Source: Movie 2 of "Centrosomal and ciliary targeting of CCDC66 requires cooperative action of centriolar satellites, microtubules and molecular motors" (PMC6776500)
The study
The authors use human retinal pigment epithelial (RPE1) cells to ask how CCDC66 reaches the centrosome and cilium, and what microtubules, molecular motors and centriolar satellites (small membrane-less granules found around the centrosome) do in this.

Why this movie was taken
It is the basic recording of satellite motion in untreated, asynchronous interphase cells stably expressing GFP-CCDC66 at near-endogenous level. GFP is shown in grey/white; the fusion protein labels satellites and the centrosome. Single panel, confocal, one position. Small coloured circles are added by tracking software, not fluorescence: they mark tracked granules, and past positions stay on screen as trails. Colour is a class assigned from each track's persistence ratio (direct distance divided by total distance, cutoff 0.5): magenta for the higher class, green for the lower. 100 frames, 0.375 s apart; the printed clock runs from 0 to 37.125 s. A scale bar is drawn, but its length is not given.

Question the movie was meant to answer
How do individual CCDC66-positive satellites move over tens of seconds, how far, and in what direction?

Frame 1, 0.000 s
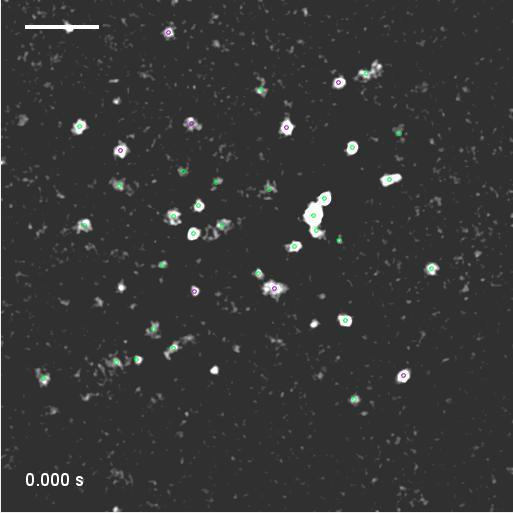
Centriolar satellites are membrane-less granules, scaffolded by PCM1, that carry proteins such as CCDC66 to and from the centrosome and cilium. In interphase RPE1 cells, microtubules radiate largely from the centrosome, with minus ends near it and plus ends outward. Other work shows that dynein drives at least part of the satellites' centrosome-directed movement, and that impairing dynein or microtubules disperses them (PMC5219025); plus-end-directed kinesins are natural candidates for outward moves. Between such runs, a granule can diffuse, pause or stay tethered. This recording asks which of these behaviours dominates for individual granules, and in which direction they go.

At this moment, GFP-CCDC66 is concentrated in one large, intense body, probably the centrosome, with a smaller body touching it on each side that could be docked satellites or part of the centrosome itself. A few dozen separate granules are spread through the surrounding cytoplasm, some far from the centrosome, so the pool is dispersed rather than collapsed onto it. Granules differ in size and brightness, which may reflect CCDC66 content or depth in the cell. One elongated granule could be two satellites in contact.

No motion can be read yet. The track classes summarise later displacement: about eight granules, all away from the centrosome, are in the higher-persistence class, and most are in the lower. Persistence reports straightness, not speed or direction along microtubules.

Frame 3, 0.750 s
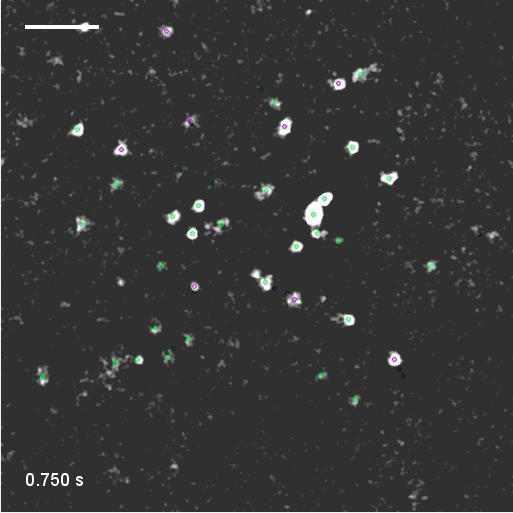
A minority of satellites are already travelling while most only jiggle in place. One bright satellite well away from the centrosome takes two successive steps along a line pointing almost exactly at it, covering about a quarter of the scale bar in 0.75 s. That direction fits dynein carrying it toward microtubule minus ends, though two steps cannot prove a motor run.

Below the centrosome, the broad GFP-CCDC66 granule, counted earlier as one, resolves into at least two. One moves off while the other stays near a smaller neighbour. This could be fission, or two satellites that had overlapped in projection. The departing granule moves mostly sideways relative to the centrosome, so its path is neither clearly inward nor outward; it may follow a non-radial microtubule.

The centrosome and its upper companion hold position, so whole-cell drift does not explain these moves. Several dim granules fade, probably by leaving the focal plane, so their tracks are less reliable.

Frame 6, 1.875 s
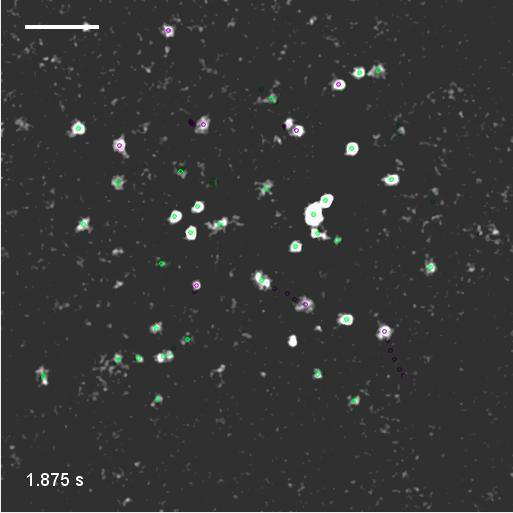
The peripheral satellite continues its inward run. Five consecutive steps have now carried it about two-thirds of the scale bar closer to the centrosome at a roughly even pace, without reversal. Diffusion would rarely give so many aligned steps, so dynein-driven transport is now the stronger reading. Its path bends slightly off the direct line, as it would on a curved microtubule.

The satellite that moved sideways away from its neighbours below the centrosome instead slows over successive steps and nearly stops. It also looks dim and diffuse, so motion in depth may hide part of its path, but detachment or an obstacle could also end a run. Its former neighbours now touch; whether they fuse is unresolved.

Two satellites above the centrosome begin moving late in the interval. The farther one heads largely inward, while the nearer one moves mostly sideways and separates from a smaller granule, by fission or simply unmasking. Most others, including those beside the centrosome, keep jiggling in place, so directed movement is both intermittent and individual.

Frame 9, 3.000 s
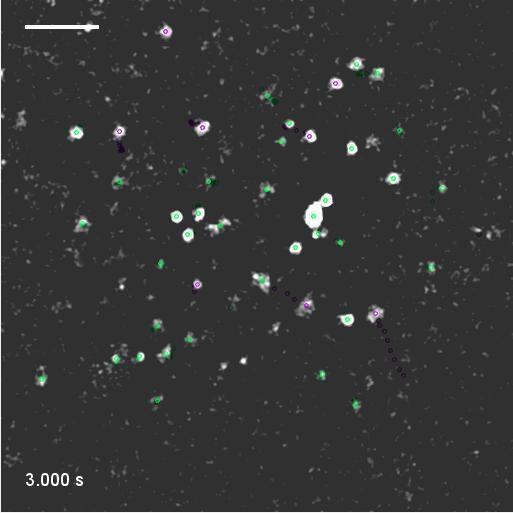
Directed satellite runs are now ending and starting independently of one another. The peripheral satellite keeps going inward without reversing, and eight consecutive steps bring it roughly nine-tenths of a scale bar from its start. It has slowed a little and its image has become diffuse, so it may be climbing or sinking as it travels. The sustained heading still fits dynein.

The satellite that slowed below the centrosome has now stalled, and the distant one that was heading inward above has also stopped. The nearer upper satellite moves clear of its small neighbour, mostly sideways, in shrinking steps. Meanwhile a satellite far to one side begins a run in growing steps, mostly across the radial direction and slightly outward, and another above the centrosome shifts about a tenth of a scale bar outward. Inward transport is therefore not the only behaviour, though kinesin, non-radial microtubules or cytoplasmic flow could explain these.

The centrosome and its upper companion stay put, so no delivery is visible.

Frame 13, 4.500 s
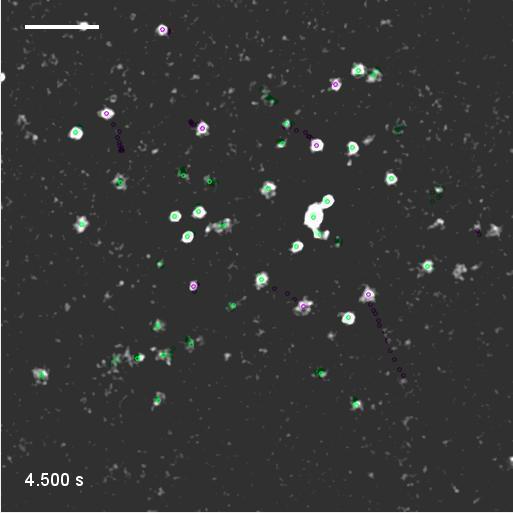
The clearest new behaviour is outward travel. The satellite far to one side, which had been moving mostly across the radial direction, now heads largely away from the centrosome, taking two long steps and then two short ones as the run ends. It is about a quarter of a scale bar farther out, consistent with kinesin on a plus-end-outward microtubule, although dynein on an oppositely oriented one would look the same.

The peripheral satellite is still going inward, but at little more than half its earlier pace. After about 4.5 s it has covered roughly half its original distance to the centrosome. Extra drag, crowding, opposing motors or movement in depth could slow it.

The nearer upper satellite turns from sideways to mostly inward, makes a brief advance and nearly stops, perhaps after switching microtubules. The satellite below the centrosome remains stalled, while its two former neighbours now look like one compact granule, through fusion or overlap. The centrosome holds position, with no clear delivery.

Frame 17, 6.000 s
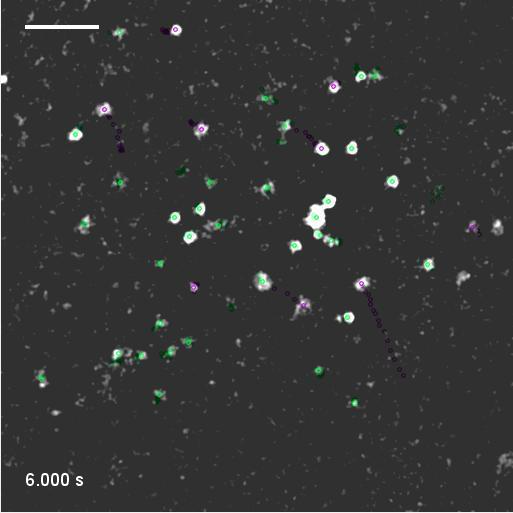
The peripheral satellite keeps its inward heading but is losing speed. It advances in short steps totalling a little under a fifth of a scale bar in 1.5 s, roughly a third of its initial pace, without clearly reversing. Dynein probably still has hold of it, perhaps with fewer engaged motors or more drag, though movement in depth would also shorten the visible steps.

A satellite at the far upper edge starts a slow oblique run in successive small steps that bring it partly closer to the centrosome. The nearer upper satellite pauses for most of the interval, then makes one mostly sideways step. The outward-moving satellite far to one side makes one more small step and holds.

At the centrosome's lower edge, a lobe of the two-part companion separates late and lies beside a dim neighbour. That could be a satellite undocking, or a change in focus. The two former neighbours below the centrosome look broad and uneven again, so their apparent merging now favours overlap over fusion.

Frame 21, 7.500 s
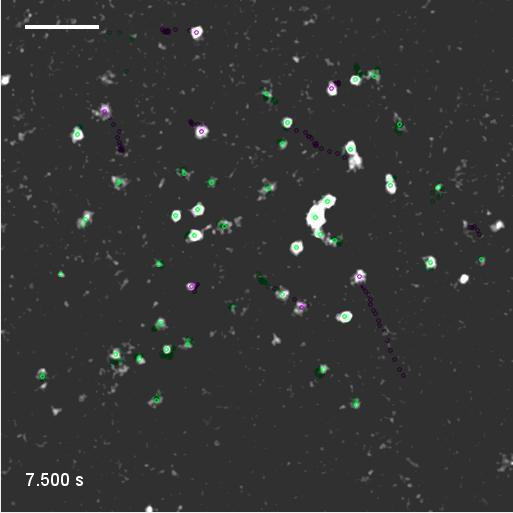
Satellite runs resume here without leading to delivery. The nearer upper satellite leaves its pause and travels in regular steps, about half a scale bar in all, into a stationary satellite. It touches at 7.125 s, then appears as a diffuse body on the far side while the other stays put. It probably slid past at another depth, though brief contact is possible. Its distance from the centrosome hardly changes, so it may be following a non-radial microtubule.

Below the centrosome, one of the two paired satellites departs along the trail of the satellite that left earlier, covering about a third of a scale bar. This confirms overlap rather than fusion, and a shared route suggests the same microtubule or bundle. Its partner fades.

The far upper satellite continues its oblique run, while the peripheral one creeps inward only about a tenth of a scale bar. The centrosome's lower lobe is touching again, so the separation noted at 6.000 s was probably a focus change, not undocking.

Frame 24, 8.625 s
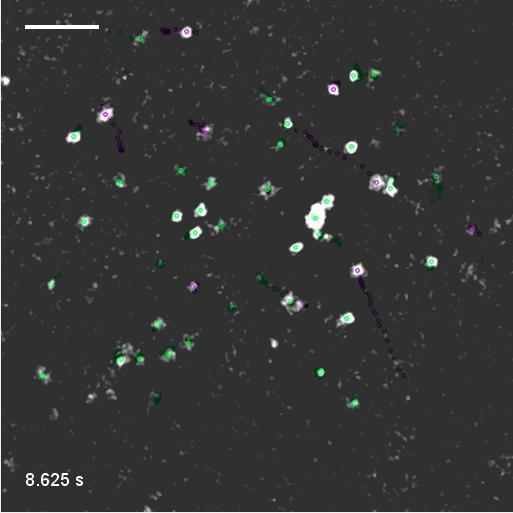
Two-way movement now appears within a single satellite. The far upper one reverses and retraces about a seventh of a scale bar along its own trail in three shortening steps. Opposing motors taking turns on one microtubule could do this, as could a switch to an antiparallel neighbour or elastic recoil of a strained track.

The nearer upper satellite covers another two-fifths of a scale bar, leaving the stationary one clearly behind, which confirms passage without lasting attachment. It now abuts a second satellite, still at nearly constant distance from the centrosome, so its route remains non-radial.

Below the centrosome, the later-departing satellite catches up with the stalled leader by 8.250 s, and both stay there. Stopping at the same spot suggests a microtubule end, crossing or obstacle, though the leader itself may block the way.

The peripheral satellite creeps inward by less than a tenth of a scale bar. A dim granule briefly touches the centrosome's lower companion but shows no stable docking.

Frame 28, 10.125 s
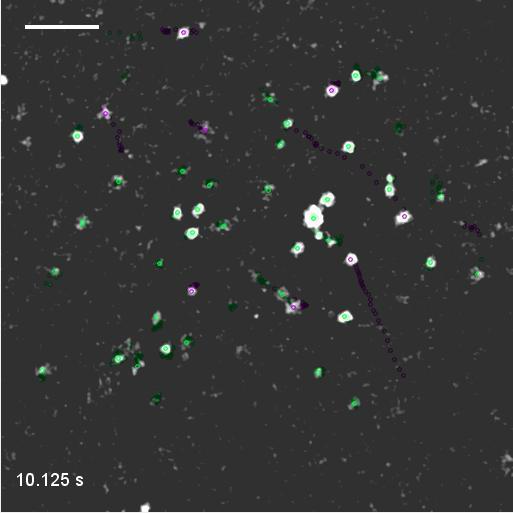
The nearer upper satellite passes a second obstacle and, for the first time, its route turns partly outward. It overlaps the neighbour at 9.000 s, emerges on the far side and is clear by 9.750 s, covering about three-fifths of a scale bar in uneven steps. It ends roughly a quarter of a scale bar farther from the centrosome. The neighbour, now resolved as two touching granules, stays put, so again there is no lasting attachment or co-transport. One long run can therefore switch from nearly tangential to outward, consistent with a motor following a curved microtubule or changing tracks; which motor is unknown.

The peripheral satellite advances inward by nearly a fifth of a scale bar in small, even steps, a little faster than before, so its slowing was not a terminal stall. Below the centrosome, the follower backs a short way along its trail, leaving the leader behind, which weakens the idea of stable contact. A dim granule lingers beside the centrosome's lower companion without clear docking.

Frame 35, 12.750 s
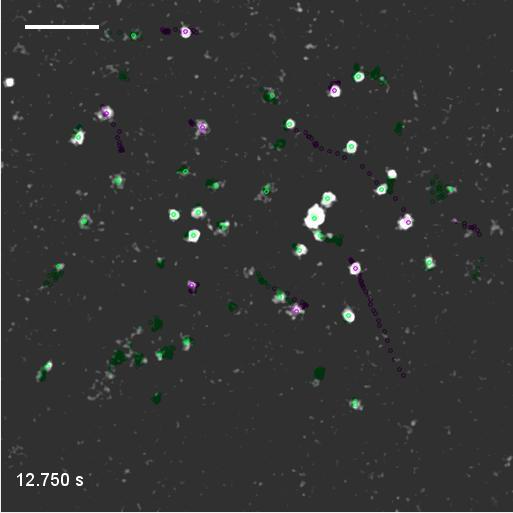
The peripheral satellite, the clearest inward traveller so far, now reverses before reaching the centrosome. It holds at its innermost point until about 11.25 s, then backs out roughly an eighth of a scale bar along its own trail, mostly by 12.0 s, and stops. Its neighbours shift far less, so drift cannot explain this. Dynein may have let go or yielded to a kinesin, though recoil of a strained microtubule would also fit; a long inward run need not end in delivery.

Beside the upper satellite's route, the two touching granules gradually part. The lower moves about a tenth of a scale bar, largely toward the centrosome, while its partner edges the other way. They may have been neighbours rather than one splitting satellite. The satellite that passed them has almost stalled.

The dim granule beside the centrosome's lower companion can no longer be separated from it. It may have docked, but it could equally have faded, with its track relinked to the companion.

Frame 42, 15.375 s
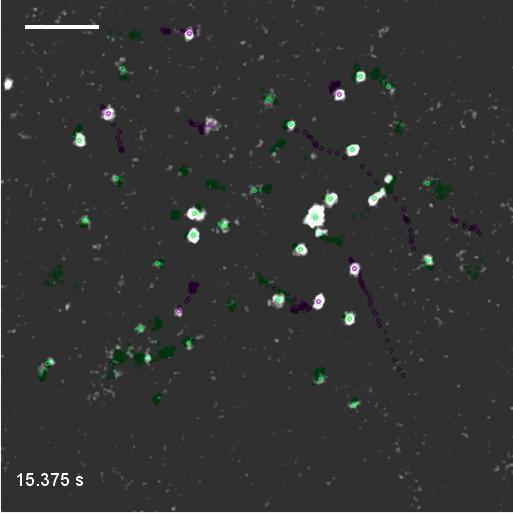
Paused satellites are restarting, so the stalls were reversible. Below the centrosome, the leader leaves the follower behind and moves mostly sideways and slightly inward for about a third of a scale bar, then stops by about 14.6 s. Its restart weakens my suggestion that it had reached a microtubule end; a crossing, a temporary obstacle or a motor changeover fits better.

Two satellites meet in a small group on the side of the centrosome away from the upper satellite's route. One that had only jiggled for 15 s closes about a quarter of a scale bar in the single step to 15.375 s and now abuts its neighbour. A brief motor pull or release of a tether could do this; whether they join is not yet clear.

Outward travel is also common here. Farther out on that same side, a satellite that had jiggled for about 13.5 s runs largely outward for two-fifths of a scale bar. A dim granule appears beside the centrosome by 14.25 s, brightens and moves obliquely outward to touch the lower of the two parted granules. It probably rose into focus, since no undocking is visible. Kinesin could drive both.

The nearer upper satellite resumes its tangential-to-outward path, then dims and is lost, probably in depth. The peripheral satellite holds after its reversal, with still no clear delivery.

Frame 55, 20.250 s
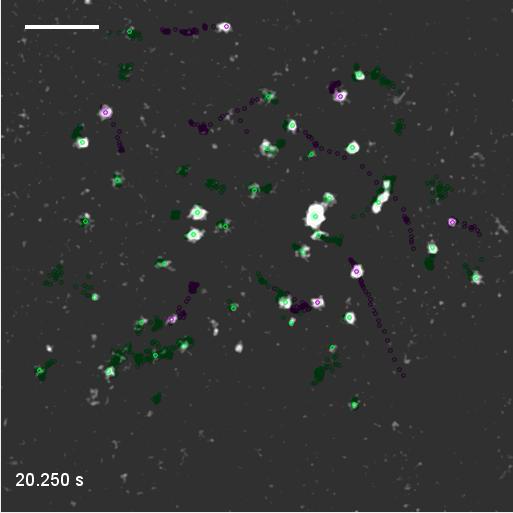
Two satellites make directed moves across the radial direction, so long travel need not change distance from the centrosome much. A diffuse satellite above and to one side of the centrosome leaves its pause and covers about seven-tenths of a scale bar in uneven steps until about 17.6 s, when it nears a stationary neighbour. It then reverses: still bright, it backs about a fifth of a bar along its own trail by 18.4 s, then seems to turn inward while dimming, and is lost by 19.5 s. Opposing motors or a track switch could do this. The far upper satellite, the one that reversed near 8 s, creeps along the upper margin until 19.5 s, then makes more than half of its half-scale-bar displacement in the last 0.75 s. Motor engagement on non-radial microtubules could produce such a burst.

The two satellites that met at 15.375 s form one compact body by 15.75 s, with roughly one and a half times the light of either alone, and have not come apart. This may be fusion, though tight stacking would look the same.

The two granules I described as parting touch again from about 18.0 s, forming a row of distinct lobes. Loose tethering or chance crowding fits better there than fission or fusion.

The peripheral satellite has not resumed its inward run, the leader below has not restarted, and the centrosome shows no clear delivery.

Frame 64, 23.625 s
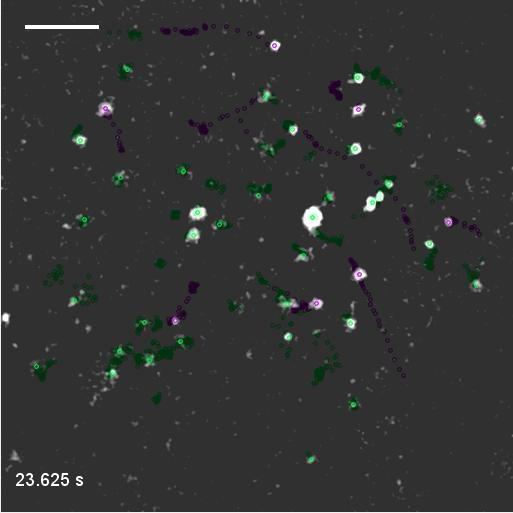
The satellite at the upper margin sustains its burst and bends partly inward. It travels nearly three-quarters of a scale bar in fairly even steps until about 22.5 s, then stops, ending a little under half a scale bar closer to the centrosome. One run can therefore turn from crosswise to inward; a motor on a curved microtubule would explain this, probably dynein, though the filament's polarity is unknown.

Another satellite above the centrosome pauses, shifts over a quarter of a scale bar mostly sideways between 21.375 and 21.75 s, and pauses again. That single step is more than twice as fast as the peripheral satellite's early run. It could be a brief motor engagement, microtubule movement or a relinked track.

The centrosome's lower companion fades into its edge and is gone by about 21.75 s. Docking is possible, but focus loss is equally likely. The touching row loosens again, supporting weak association. The peripheral satellite and the leader below remain paused.

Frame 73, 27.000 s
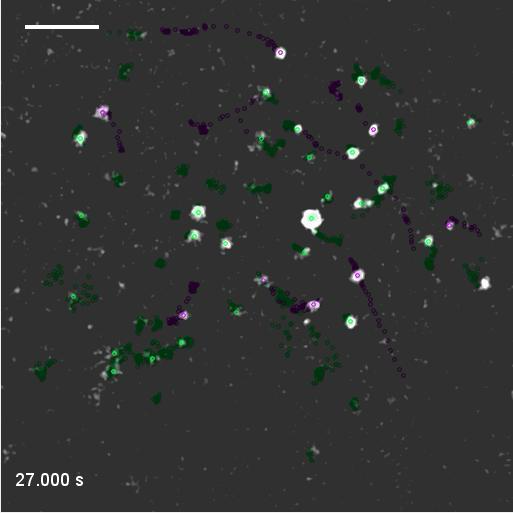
Two satellites now travel back over routes already used. The upper-margin satellite reverses for a second time, retreating roughly a quarter of a scale bar along its trail by 25.5 s, then steps inward again past its earlier stopping point. This fits opposing motors, or dynein releasing and re-engaging; its net inward gain is only about a tenth of a scale bar.

Below the centrosome, the follower's resting place empties between about 24.0 and 25.9 s while the leader stays put. A diffuse satellite leaves that place and moves about two-fifths of a bar, mostly crosswise, back along the route by which leader and follower came. It is most likely the follower reversing, although two bodies overlap briefly as it departs. One track or bundle may therefore carry traffic both ways.

The satellite that jumped around 21.5 s stays paused until 25.5 s, then moves over a third of a scale bar obliquely inward by 26.25 s and stops. A second burst makes a relinked track less likely and favours brief motor engagement.

A dark gap now separates the centrosome from its upper companion, which has faded to less than half its early brightness; focus loss, detachment or loss of CCDC66 could explain this. A small lobe reappears intermittently at the lower edge, so focus loss explains that companion's disappearance better than docking. In the touching row, the lowest body edges inward and resolves into two, again supporting loose association.

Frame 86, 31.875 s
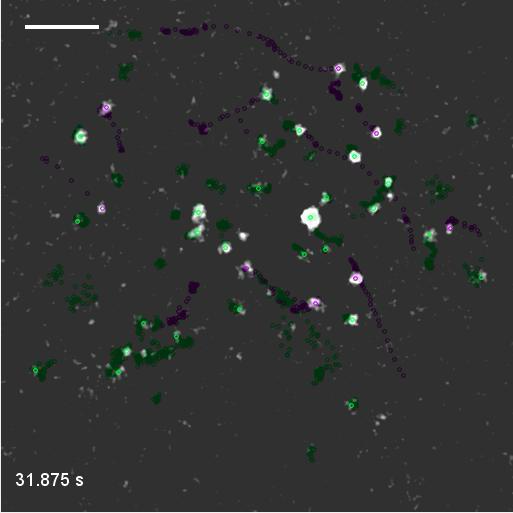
The longest-travelling satellite resumes inward and then turns crosswise, while a new satellite runs quickly inward. The upper-margin satellite continues inward until about 29.25 s, then travels at nearly constant distance from the centrosome and stops by about 31.1 s. It covers about four-fifths of a scale bar here but gets only a quarter of a bar closer. Across the movie its track spans over two bars, about half of it gained toward the centrosome. A motor on a curved or non-radial microtubule fits that mismatch.

Far to the opposite side from the peripheral satellite, a dim satellite comes into view by about 29.6 s, stays put until 30.4 s, then moves about one bar obliquely inward in 1.5 s. Its speed, about twice the peripheral satellite's early one, suggests dynein, and the run is too directed for diffusion. It is still moving.

The satellite retracing the shared route below, probably the follower, stalls by 29.25 s about a third of a bar beyond where the follower first rested, so it overshot its origin. The peripheral satellite stays paused. A lobe at the centrosome's lower edge brightens near 30.4 s, then vanishes again, so no delivery is established.

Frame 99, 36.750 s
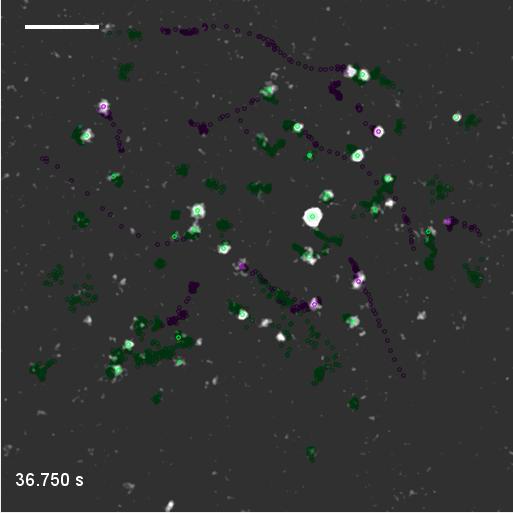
The rapidly inward-moving satellite makes the movie's largest inward gain, yet stops well short of the centrosome. It travels a little over one more scale bar along a curved path, then slows after about 33.4 s, and at 34.5 s lies against a stationary pair. Since appearing it has gained nearly two bars, more than half its original distance, which strengthens the dynein reading; it is still almost two bars out, farther than the peripheral satellite's closest point. Its track then ends; a dim granule just behind may be the same satellite after release or a small backslide, or simply a neighbour.

The upper-margin satellite creeps crosswise until it touches its neighbour, which also shifts, so contact need not mean capture. On the opposite side from the fast runner, a satellite brightens and, after about 35.25 s, moves a fifth of a bar obliquely inward.

The peripheral satellite stays paused, and the centrosomal lobe flickers without establishing delivery. Over 37 s, brief, bidirectional and often non-radial runs interrupt mostly local jiggling.

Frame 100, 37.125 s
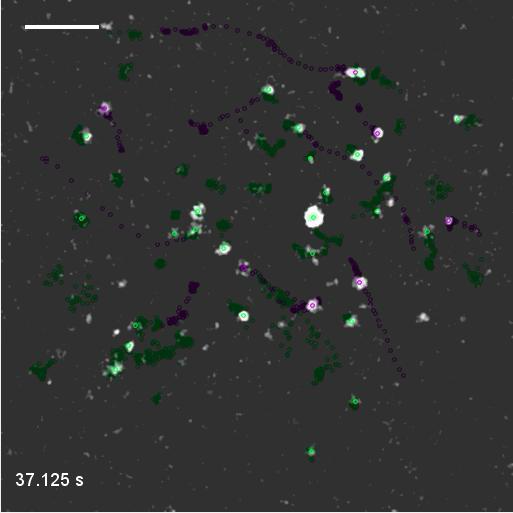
Almost nothing new happens in this last 0.375 s: the satellites jiggle by small fractions of a scale bar, and no fresh directed run can be read from a single step. The upper-margin satellite and its neighbour, two touching bodies a frame ago, now form one elongated body with a single track. They have closed together at least in projection, but one frame cannot separate fusion from overlap: most touching satellites in this cell later came apart, whereas the two that met at about 15.4 s never did.

The dim granule behind the stationary pair, possibly the fast inward runner, stays distinct from it. The peripheral satellite remains paused, and the centrosome ends without a clear delivery.

Over 37 s, most CCDC66-positive satellites stayed local while a minority travelled up to about two and a half scale bars, inward, outward or crosswise, often stopping or reversing. Intermittent motor transport along microtubules, with dynein likely for the long inward runs, probably underlies this, but untreated cells alone cannot identify the motors.

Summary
Centriolar satellites carry CCDC66 and other proteins around the cytoplasm, probably with motors moving them along microtubules between periods of diffusion or tethering. Through 37 s, most GFP-CCDC66 satellites only jiggle, while a minority make intermittent runs. One peripheral satellite moves inward from 0 to about 11 s, covering roughly two-thirds of its distance to the centrosome. It then reverses, stays mostly paused, and ends about a third of a scale bar farther out than its innermost position. Another moves outward by 4.5 s and holds. A third travels about two bars by 10.125 s yet ends nearly as far from the centrosome as it began. The upper-margin satellite runs and reverses near 8 s, runs inward from about 19.5 s, backs up, resumes and turns crosswise, finally touching a neighbour. A fast satellite gains nearly two bars inward between about 30 and 34.5 s but stops short. Dynein probably drives the long inward runs, but no delivery is established.

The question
The movie answers this partly. Most satellites stay local; a minority move in bursts, mostly lasting a few seconds but once about 10 s, with net displacements up to about two and a half scale bars. Runs go inward (0–10.125 s; about 30–34.5 s), outward (4.5 s) or crosswise (4.5–10.125 s; 29–31 s), and some reverse (near 8, 12, 18 and 25 s). The trails at 37.125 s show that path length poorly predicts progress toward the centrosome. Physical distances and speeds cannot be given without the bar length. One focal plane hides movement in depth, this is one cell, and neither microtubules nor motors are labelled. The persistence class reports straightness, not direction, and is no count of directed satellites: several higher-class ones jiggle so long that their ratio, estimated from the marked positions, falls below 0.5.

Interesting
Satellite contacts end in different ways. One satellite passes two obstacles (about 7–10 s), and a row beside its route touches, loosens and touches again (10–27 s), suggesting weak cohesion or only overlap. In contrast, two satellites that meet at 15.375 s form one brighter body that never separates, the movie's best candidate for fusion. Confidence: moderate that some contacts are reversible, low that the joined pair fused. Fast volumetric imaging, with two photoconverted satellite populations to detect content mixing, would test it.

Below the centrosome, two satellites follow one route (0–8 s), and the later one probably retraces it in the opposite direction (about 24–29 s), overshooting its origin while the other stays. A shared bundle or alternating motors could support this. Confidence: moderate for the shared route and reversal, low for the cause. Co-imaging microtubules and plus-end markers, with acute dynein inhibition, would test it.

The bodies flanking the centrosome, bright at 0–10.125 s, have faded or shrunk by 23.625 s, and the upper one is then separated by a gap. The centrosome is too near the display's ceiling to exclude bleaching, and many granules dim, but the upper body loses about two-thirds of its light while several stationary satellites lose only about a sixth. Satellites could detach or exchange CCDC66, but focus loss is equally plausible. Confidence: low. Volumetric imaging with PCM1 and centriole markers, plus photobleaching recovery, would separate these.

